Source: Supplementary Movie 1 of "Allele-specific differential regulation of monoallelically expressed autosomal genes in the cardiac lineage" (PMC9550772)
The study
The authors derive male F1 hybrid mouse embryonic stem cells (C57BL/6J mother, CAST/EiJ father), differentiate them in vitro towards cardiac cell types, and use bulk and single-cell RNA sequencing to ask which parental allele of each autosomal gene is expressed.

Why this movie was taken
It is part of the basic description of the differentiation cultures. It shows one cardiac body, a three-dimensional aggregate. To make these, stem cells are aggregated in hanging drops for 48 h, then cultured unattached in medium with ascorbic acid, typically for another 5 to 6 days; the exact age of this one is not given. No drug or genetic perturbation is described. Single panel, greyscale brightfield, Zeiss Observer Z1 inverted microscope, ×10 objective; no fluorescent marker. The aggregate nearly fills the field and its top edge is cut off. No clock or scale bar is visible in the frames supplied, and frame interval and duration are not stated. Many frames in the file are repeats (about 341 distinct of 1961).

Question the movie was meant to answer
Does the cardiac body move or change shape over time, and if so, where and with what timing?

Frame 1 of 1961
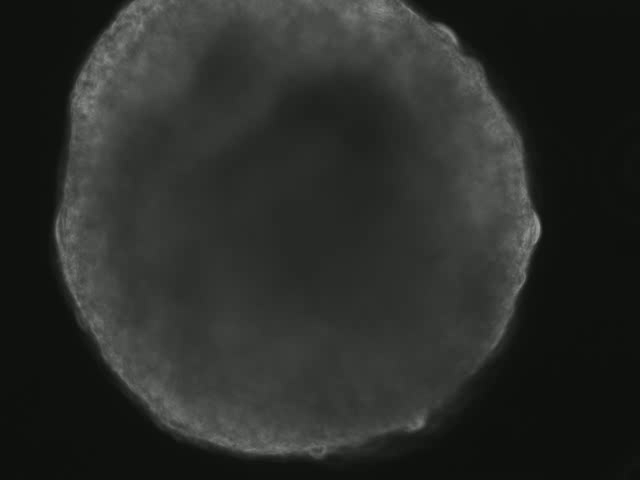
The cardiac body is a free-floating aggregate of thousands of cells descended from hybrid mouse stem cells that stuck together in a hanging drop. In such aggregates generally, cells signal to one another and sort into germ-layer derivatives; some mesoderm becomes cardiac progenitors and then cardiomyocytes, a path that ascorbic acid favours. Young cardiomyocytes often fire spontaneously: membrane depolarisation lets calcium in, more is released from internal stores, actomyosin sarcomeres shorten, and gap junctions carry excitation to coupled neighbours. With no label, cell identity is invisible here, so movement is the available functional readout: a rhythmic, recurring deformation would indicate beating muscle, and its location would show where contractile tissue pulls.

At this moment the aggregate is compact and cohesive, with a nearly round, continuous border and few loose cells, as expected when strong cell adhesion and surface tension hold it together. The medium is nearly black, so the tissue is seen mainly by light it scatters toward the lens: its margin is bright with a fine cellular texture, whereas the interior is dim, probably because the tissue is thick; necrosis cannot be judged from this. The surface is not uniform: small bulges protrude on opposite flanks, and the flank in the close-up flattens above its bulge, perhaps reflecting local differences in outer-layer tissue. One still frame cannot say whether that flank is relaxed, contracted or simply shaped this way.

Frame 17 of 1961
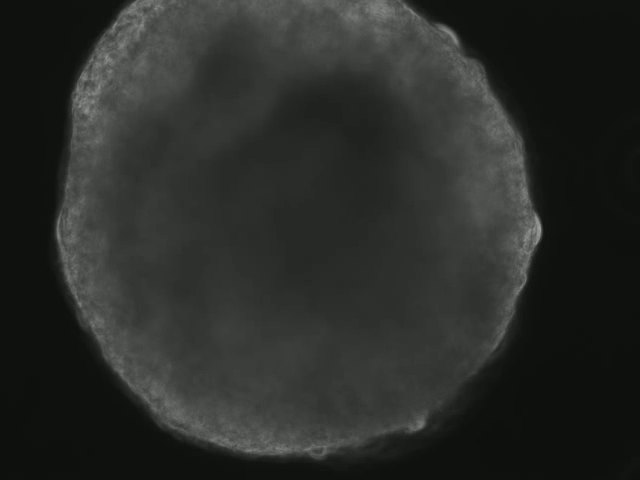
The cardiac body makes one quick twitch and recovers, probably a beat. By frame 4 the aggregate has shifted and rotated slightly, the close-up flank has moved inward and straightened so that its bulge stands out less, and a low bulge has appeared on the lower margin of the opposite side. By frame 9 most of this has reversed, and by frame 17 the outline nearly matches the start.

Much of the motion is whole-body displacement, which a nudge or fluid movement could also cause, but the local shape changes suggest an internal pull. Coupled cardiomyocytes probably shortened together as calcium rose, swinging the unattached body, and the tissue recoiled elastically as calcium was cleared. The pulling cells cannot be placed, because passive tissue is dragged along.

The flank's shape in frame 1 is therefore probably close to its resting state. A single twitch does not establish rhythm; recurrence would.

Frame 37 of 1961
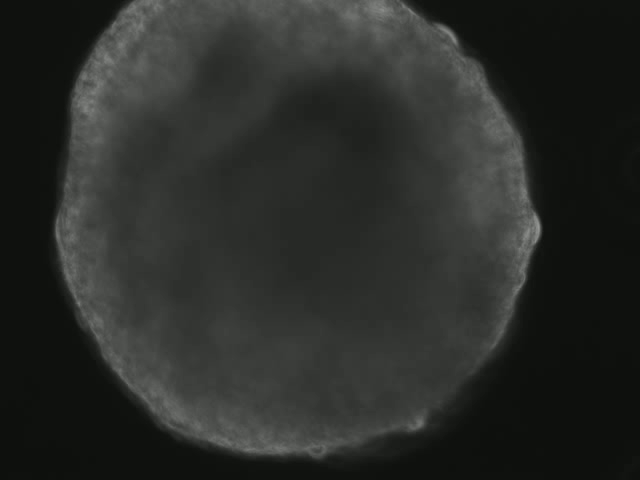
The cardiac body is at rest: after the twitch it holds its recovered shape, with no second contraction visible through frame 37. Both flank bulges and the lower margin keep their form and position to within a very slight shift, and the low bulge that appeared during the twitch does not return. The margin texture softens slightly in the last image; this could be focus or compression, but also the first faint movement of another contraction, so it is not a change in the tissue.

If the twitch was a beat, this is the relaxed phase between beats. In young cardiomyocytes generally, cytosolic calcium is then low, and pacemaker-like cells depolarise slowly through HCN currents and calcium release from internal stores until they reach threshold; none of this is visible here. The quiet makes continuous fluid drift a less likely cause of the earlier movement, but a single nudge would also be followed by stillness. A second twitch with the same local deformation would be the telling evidence.

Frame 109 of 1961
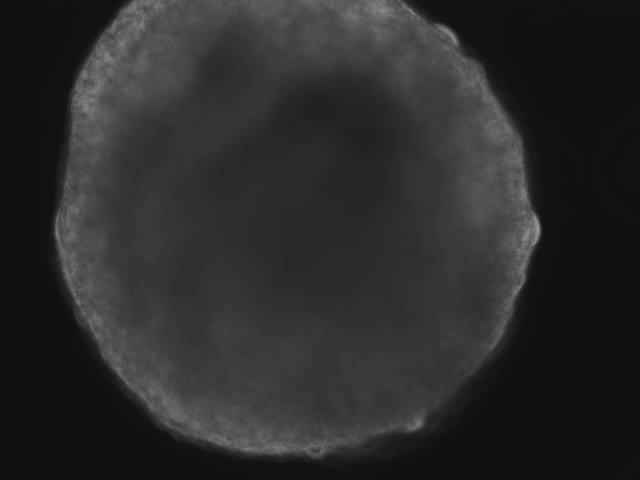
The cardiac body contracts twice more in the same pattern, which makes beating cardiomyocytes much the likeliest cause. At frame 41, just after the previous rest, the aggregate swings over, the close-up flank moves in and straightens, and the low bulge returns on the opposite lower margin. Most of this has reversed by frame 45, and the body rests until about frame 73. The same sequence follows at frame 77, with fast recoil by frame 81, and the nearly restored resting outline holds through frame 109.

A chance nudge would hardly reproduce the same local deformation. The repeats suggest that the same coupled muscle is excited each time and pulls on the same passive tissue, which springs back as calcium is cleared. The bulge may be tissue pushed out by shortening elsewhere, or a deeper lobe tilted into view, so it need not mark the muscle.

Contraction and recoil are brief compared with the rest that follows, as in a paced beat. The three contractions so far are each about 36 frames apart, the first sign that pacemaker-like cells set a regular delay, although two intervals cannot prove it.

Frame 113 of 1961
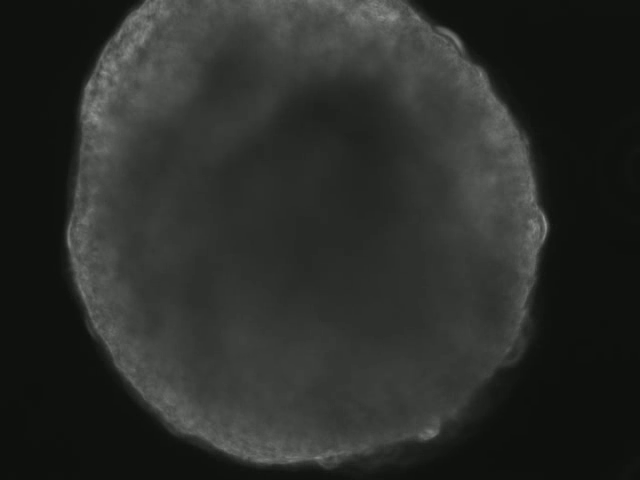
The cardiac body beats a fourth time, and its timing strengthens the case for a paced rhythm. By frame 111 the close-up flank has moved inward and straightened, the whole body has swung over, and the low bulge is back on the opposite lower margin. This state persists at frame 113, so recoil has not begun, although repeated frames could hide small changes. At the level of the flank bulges, the close-up flank moves in more than the opposite side moves out, so the body narrows there by a little under 1%, but lower down it widens as the bulge emerges. That fits muscle shortening that displaces tissue as well as swinging or tilting of the whole body.

This beat again follows the last by about 36 frames, so all three gaps so far are alike. The same deformation each time suggests that one coupled group of cardiomyocytes is recruited repeatedly, probably from a consistent starting region. Four beats make regular pacing likely, but without a clock the real rate stays unknown.

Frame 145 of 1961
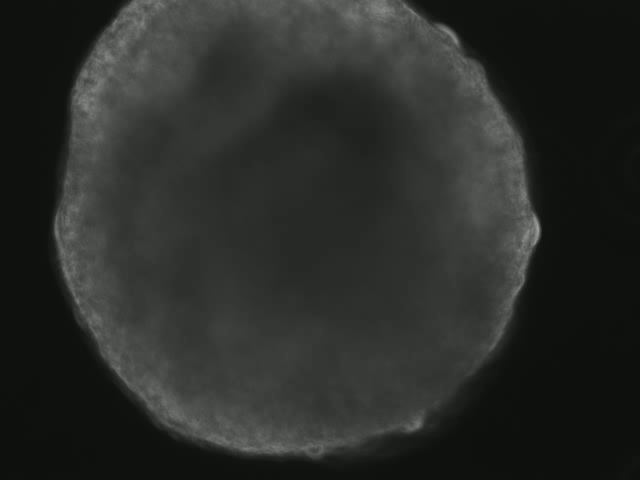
The cardiac body relaxes from its fourth beat and then rests, completing the same cycle as before. Recoil is fast at first: by frame 118 the close-up flank has moved most of the way back out, its bulge stands out again, and the low bulge on the opposite lower margin has gone. A small remaining shift fades by about frame 129, and the resting outline holds through frame 145.

In cardiomyocytes generally, SERCA pumps and sodium–calcium exchange clear calcium, so myosin cross-bridges detach. Here the stretched passive tissue then probably springs back, with viscous tissue and surrounding medium slowing the last part. The body widens only slightly as it returns, so most of the visible motion is still swinging or tilting.

No further beat appears in this interval. That fits a pause of about 36 frames, which predicts the next beat shortly after frame 145; prolonged stillness would instead suggest irregular pacing.

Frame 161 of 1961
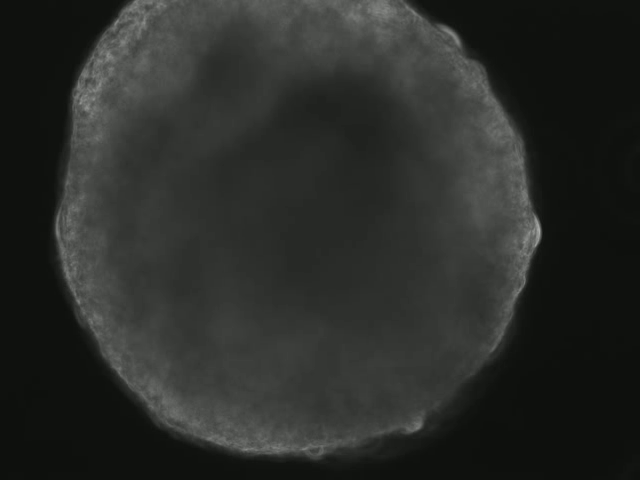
The cardiac body beats a fifth time at about the moment a regular pause predicted, so irregular pacing is now less likely. By frame 148 the close-up flank has moved in and straightened, the body has swung over, and the low bulge has reappeared on the opposite lower margin. Most of this has reversed by frame 153, and the aggregate is essentially at rest by frame 161.

All five beats so far are about 36 frames apart. A pacemaker-like group of cardiomyocytes probably reaches threshold after a similar delay each time and excites its coupled neighbours. The nearly unchanged deformation suggests that much the same muscle is recruited, with no sign of wandering or competing pacemakers, although passive tissue could hide small differences. The unlabelled outline still cannot show where excitation starts.

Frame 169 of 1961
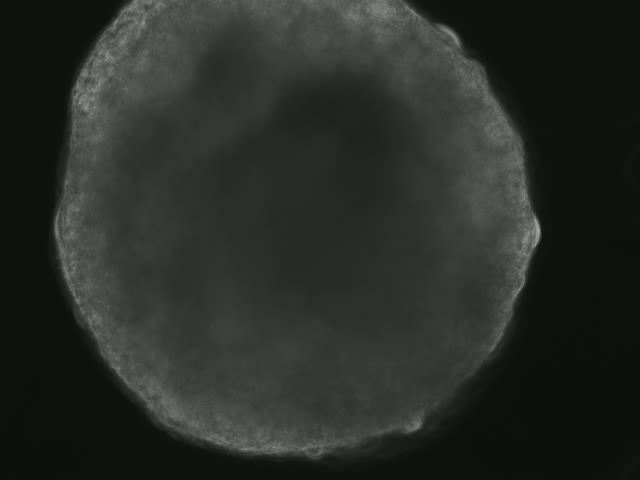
The cardiac body is resting after its fifth beat, and its muscle shows no new contraction through frame 169. Both flank bulges stand out as before, the close-up flank keeps its resting contour, and the low bulge on the opposite lower margin stays absent. Any remaining outward settling of the body is barely above the differences between neighbouring frames, so recoil was essentially complete by frame 161.

The aggregate has again returned to nearly its starting shape, so five beats have left no obvious lasting deformation, although the whole body has turned by about half a degree since the start. This suggests that the passive tissue behaves mainly elastically over these short cycles and that the muscle relaxes fully enough between beats for no residual pull to show. The quiet is expected at this point in the cycle and does not itself test the rhythm. If the pause of about 36 frames holds, the pacemaker-like cells should trigger the next beat around frames 183–185.

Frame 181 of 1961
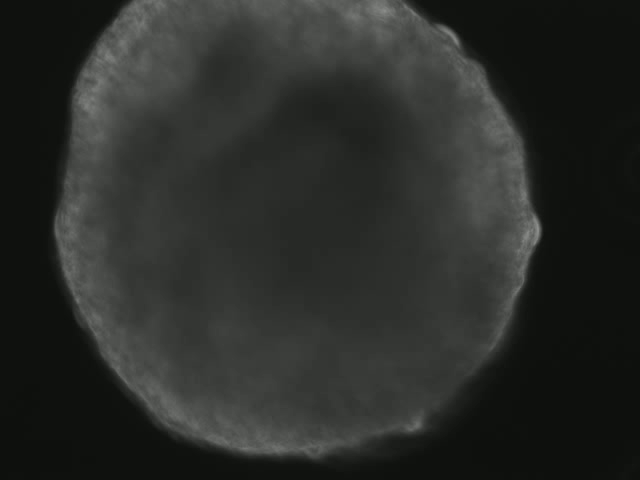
The cardiac body rests for most of this interval and then, at its end, begins its next beat. Through about frame 173 both flank bulges and the flattened stretch above the close-up bulge keep their resting shape, and the opposite lower margin shows no low bulge. From about frame 175 the margin's cell texture smears along the direction in which the body swings when it contracts, while the close-up flank creeps inward, the opposite flank outward and the lower margin outward by slightly more. A pure focus or compression change would not shift the edges this way, so the cardiomyocytes have probably just begun to shorten, and one exposure has blurred the movement.

The muscle was visibly quiet for about 12–14 frames once recoil ended. In young cardiomyocytes generally, this is when pacemaker-like cells drift toward threshold and the muscle recovers its excitability, without moving the tissue. The first motion comes just ahead of the full contraction expected at frames 183–185, so the rhythm appears to be holding.

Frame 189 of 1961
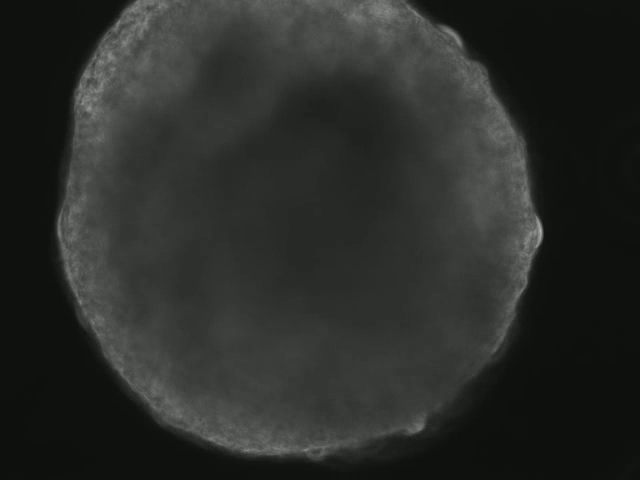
The cardiac body beats a sixth time, on schedule, so its cardiomyocytes now look steadily paced. The contraction is seen at frame 184, within the predicted window: the close-up flank has moved inward and straightened, the body has swung over, and the low bulge is back on the opposite lower margin. By frame 188 most of this has reversed, and at frame 189 only a small displacement remains, as in the slow end of earlier recoils.

The five gaps between the six beats are each about 36 frames, varying by no more than the sampling and repeated frames could explain. Such constancy suggests that pacemaker-like cells reset after each firing and drift back to threshold at a stable rate. The familiar deformation and fast recovery suggest that the coupled muscle is still recruited as a unit and calcium is cleared promptly, with no sign of a dropped or weakened beat here. The outline still cannot show where excitation starts.

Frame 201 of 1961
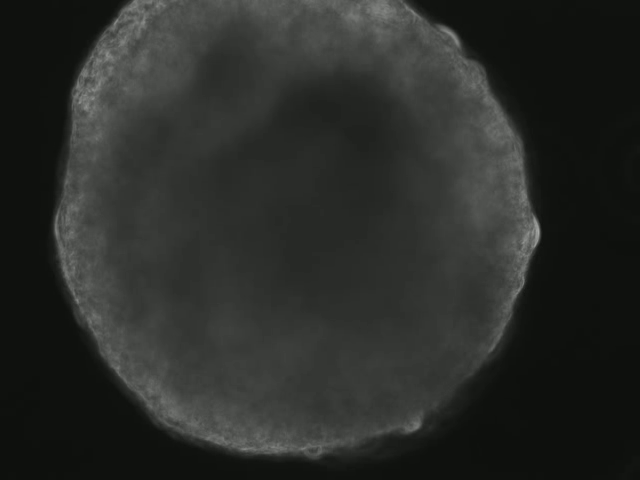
The cardiac body finishes settling from its sixth beat and comes to rest, and this last part of the recoil looks mostly passive. Both flanks shift the same small distance in the same direction, the close-up flank outward and the opposite one inward, with almost no change in width between them. The opposite lower margin withdraws somewhat further, so a little untilting or local relaxation is still going on. Most of this is done by frame 197, and little moves after that.

A muscle still relaxing strongly would more likely change the aggregate's width. Most contractile cells have therefore probably already let go, and the body is drifting back to its resting position against the drag of the medium. Viscous tissue may also slow this tail, and slight relaxation deep inside would not show in the outline.

No extra beat interrupts the settling. At the established spacing of about 36 frames, the pacemaker-like cells should fire next around frames 219–221.

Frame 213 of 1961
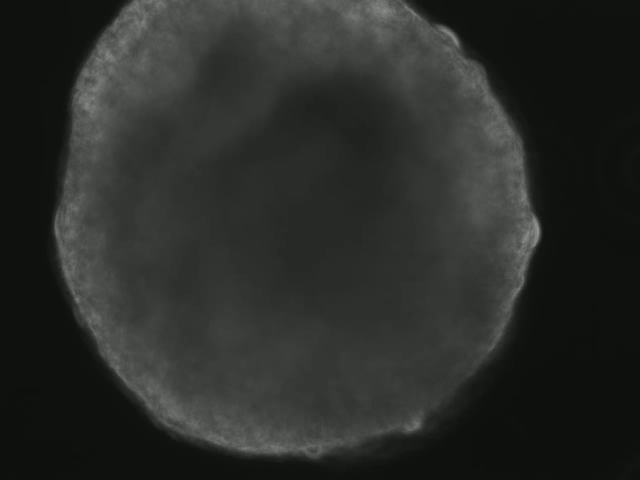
The cardiac body stays at rest almost to the end of this interval, and its muscle shows no early or extra contraction. Both flank bulges keep their form and place, the opposite lower margin stays free of the low bulge, and the settling after the sixth beat is over. In the image at frame 213 the margin texture softens and both flanks creep very slightly in the direction of the beat, which may be the first trace of the next contraction rather than a focus or compression change alone.

Returning to nearly the same position after each beat suggests a restoring force, since a truly free-floating body would probably wander. The aggregate more likely rests on the dish and rocks back under its own weight, or is weakly stuck there, though a top-down view cannot show this. It has nevertheless turned by roughly two-thirds of a degree since the start, so any hold is loose.

About 29 frames have passed since the contraction seen at frame 184, so pacemaker-like cells are probably at or near threshold. The full beat predicted for frames 219–221 lies ahead.

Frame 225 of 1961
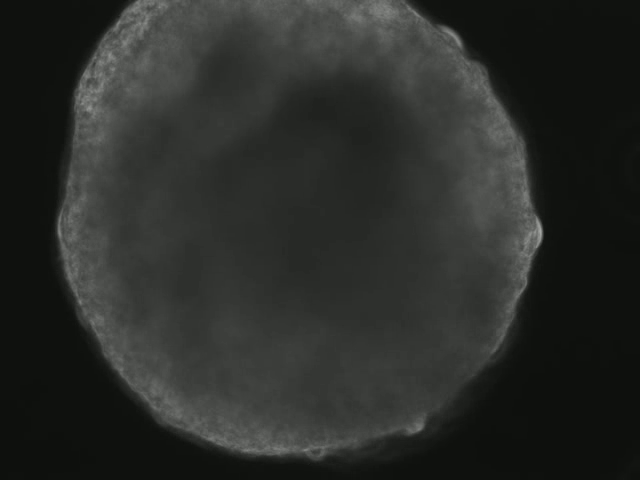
The cardiac body beats a seventh time on schedule, extending the steady run to seven beats in a row. At frame 215 it is still almost in its resting shape, with slight smearing that is probably the very start of movement. By frame 221, the end of the predicted window, the close-up flank has moved inward, the low bulge is back on the opposite lower margin, and the body is about 1% narrower at the flank bulges because the close-up flank moves further than the opposite one. The spacing still fits about 36 frames.

Recoil is quick: by frame 223 the low bulge has gone and the width is nearly restored, while a small shared displacement of both flanks remains through frame 225. Shape therefore recovers before position, again suggesting that the cardiomyocytes have largely released their pull and the whole body is now settling passively. The familiar deformation suggests that the pacemaker-like cells keep driving the same coupled muscle, though what lies inside remains invisible.

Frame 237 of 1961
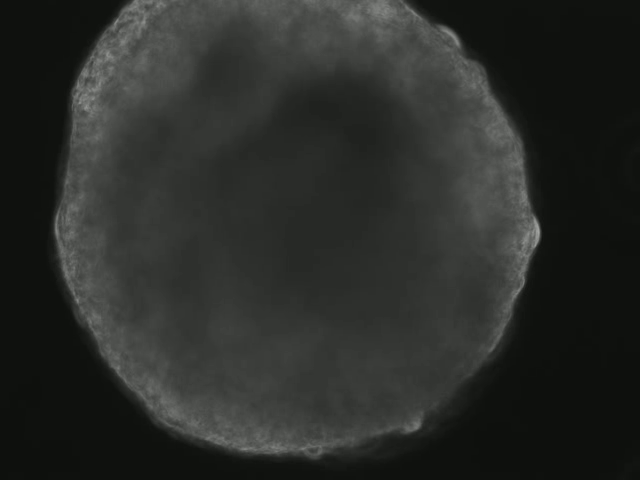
The cardiac body completes its recoil from the seventh beat and comes to rest, and as after the sixth beat this last stage looks passive. The close-up flank moves slightly outward and the opposite flank inward by about the same amount, so the aggregate shifts as a unit without visibly widening. Most of this is done by frame 233, and little changes after frame 237.

The repeat strengthens the view that most cardiomyocytes have already let go and that the body is settling under its own weight or a weak attachment, slowed by the medium. Slow relaxation in muscle hidden in the interior or touching the dish could still contribute.

No extra beat interrupts the settling. The spacing from the first beat to the seventh averages 36 frames. If that holds, the pacemaker-like cells should trigger the next beat around frames 254–258.

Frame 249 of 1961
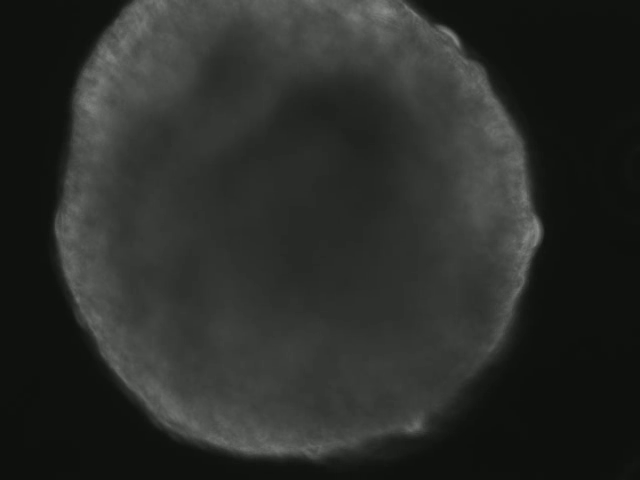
The cardiac body rests until about frame 245 and then begins its eighth beat, with no early or extra contraction before that. Up to then both flank bulges and the flattened stretch above the close-up bulge hold their positions, and the low bulge is absent from the opposite lower margin.

Between frames 245 and 247 the cell texture smears into streaks that run in the direction of the beat's swing, and by frame 249 both flanks have shifted that way, with the opposite lower margin pushed out about twice as far. That is what a contraction starting during one exposure would look like, so the cardiomyocytes are probably beginning to shorten here; a change of focus or compression would not displace the edges. The smear is stronger than in the images before the previous two beats, so the onset is arriving slightly earlier relative to the sampled images. Pacemaker-like cells may therefore be firing a little sooner than every 36 frames. Full contraction is expected within the next few frames.

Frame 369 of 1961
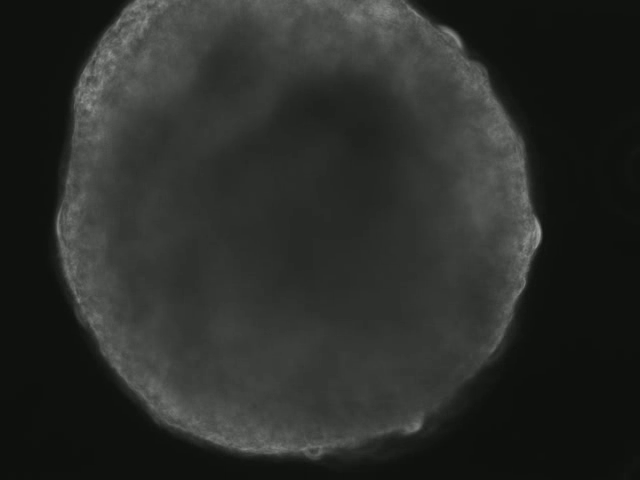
The cardiac body keeps beating in the same pattern, so its cardiomyocytes have kept their drive and coupling. Four beats fall in this interval, with contraction seen at about frames 257, 293, 329 and 365, bringing the total to eleven. Their spacing is between 35 and 36 frames, and none is missing or extra. Both flank bulges and the flattened stretch above the close-up bulge keep their form, and the sharper texture at frame 369 than at frame 249 only means that the tissue is no longer moving.

The last cycle is ordinary. The body finishes a slight settling from frame 333 and rests through frame 353. At frames 357–361 the contraction is under way: the texture is smeared, the close-up flank has moved in and the opposite flank has shifted the same way. Displacement is greatest at frame 365, with the low bulge out, and has nearly gone by frame 369. The images catch each beat at a slightly earlier stage than the last, so its peak is spread over two images and looks smaller; this is sampling, not evidence of weaker muscle.

The whole body has turned by about 0.8 degree since the start without changing size, perhaps ratcheted by its asymmetric beats or simply settling.

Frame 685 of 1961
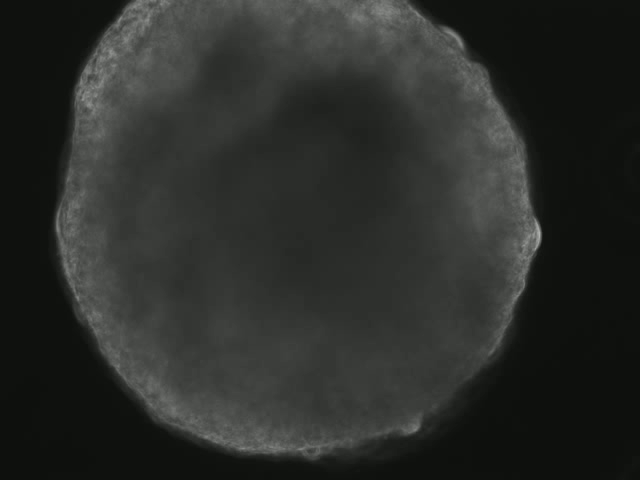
The cardiac body keeps beating with the same pattern and has not visibly remodelled, so its pacing and the coupling between its cardiomyocytes have stayed stable. Nine beats follow the one near frame 365, up to the one at frame 681, with none missing or extra and a mean spacing of about 35 frames. Both flank bulges and the border nearly match frame 369, with no visible growth or collapse, although the whole body has turned by a further 0.4 degree or so and crept slightly.

In the latest cycle, slight settling after frame 649 gives way to rest. At frames 673–677 the texture smears into streaks along the direction of the swing, the opposite flank and lower margin move out by a small amount and the close-up flank starts inward, so this image records the onset of the contraction. By frame 681 the close-up flank has moved in and its bulge has flattened, while the opposite flank has moved outward by less. Most of this has reversed by frame 685.

Pacemaker-like cells therefore set nearly the same delay as before, and the muscle shows no fatigue; differences in the apparent size of beats depend on whether an image catches the peak. The real rate stays unknown.

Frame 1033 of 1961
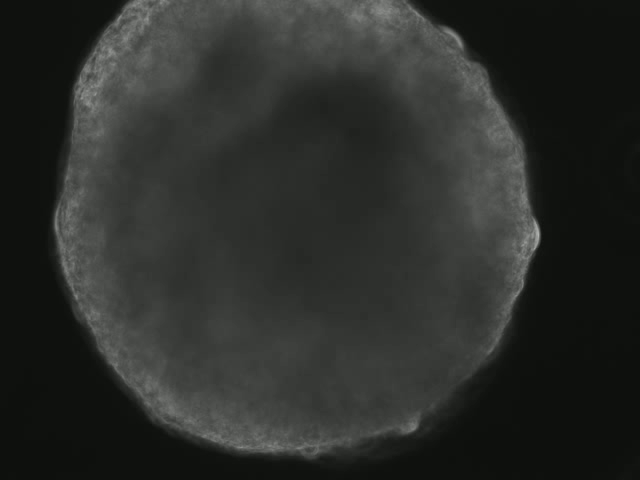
The cardiac body is still beating with the same coordinated deformation, so its cardiomyocytes have kept their coupling and show no obvious fatigue. Its border and flank bulges match those at frame 685 apart from a tiny shared shift, so there is no sign of remodelling, and its earlier slow turning has stopped. The body settles slightly after frame 997 and rests through frame 1015. By frame 1024 the close-up flank has moved in and straightened, and the low bulge is back on the opposite lower margin. Recoil is partial at frame 1029 and nearly complete at frame 1033.

Ten beats follow the one at frame 681, ending with this one, and none is missing. Their spacing averages 34–35 frames, against about 35 in the preceding stretch and 36 at the start, and the later ones are closer together than the earlier ones. The pacemaker-like cells have therefore probably sped up slightly, as small changes in temperature or ion currents can cause, but the cause is not visible.

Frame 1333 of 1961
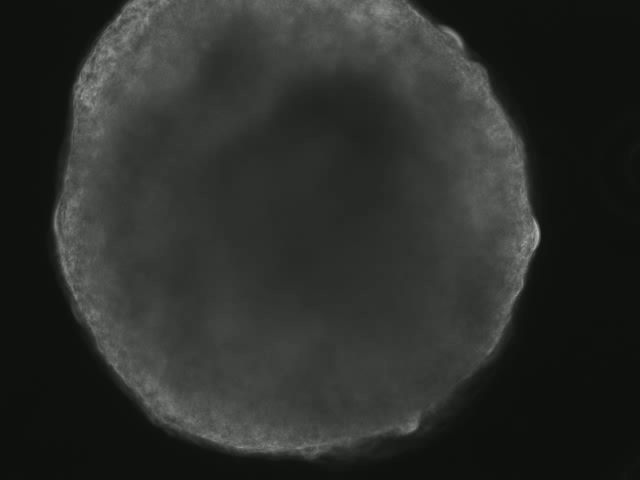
The cardiac body is still beating in its original pattern, so its cardiomyocytes remain coupled and relax fully, with no sign of fatigue or remodelling. Its border and flank bulges match frame 1033 almost exactly. After a very small settling, it rests at frame 1311. By frame 1319 the close-up flank has moved in and straightened, the body has swung over and narrowed slightly at the flank bulges, and the low bulge is back on the opposite lower margin. This state persists at frame 1324, then recoil is well under way by frame 1329 and nearly complete at frame 1333. That does not show slower relaxation, because the onset falls somewhere between samples.

Nine beats follow the one seen at frame 1024, ending with this one, and none is missing or extra. Their spacing averages about 33 frames, so the pacemaker-like cells are still firing slightly faster than the early 36-frame cycle and have held that faster rate. Each interval appears to vary by a few frames, but each distinct image lasts about six frames, so this does not show an irregular pacemaker.

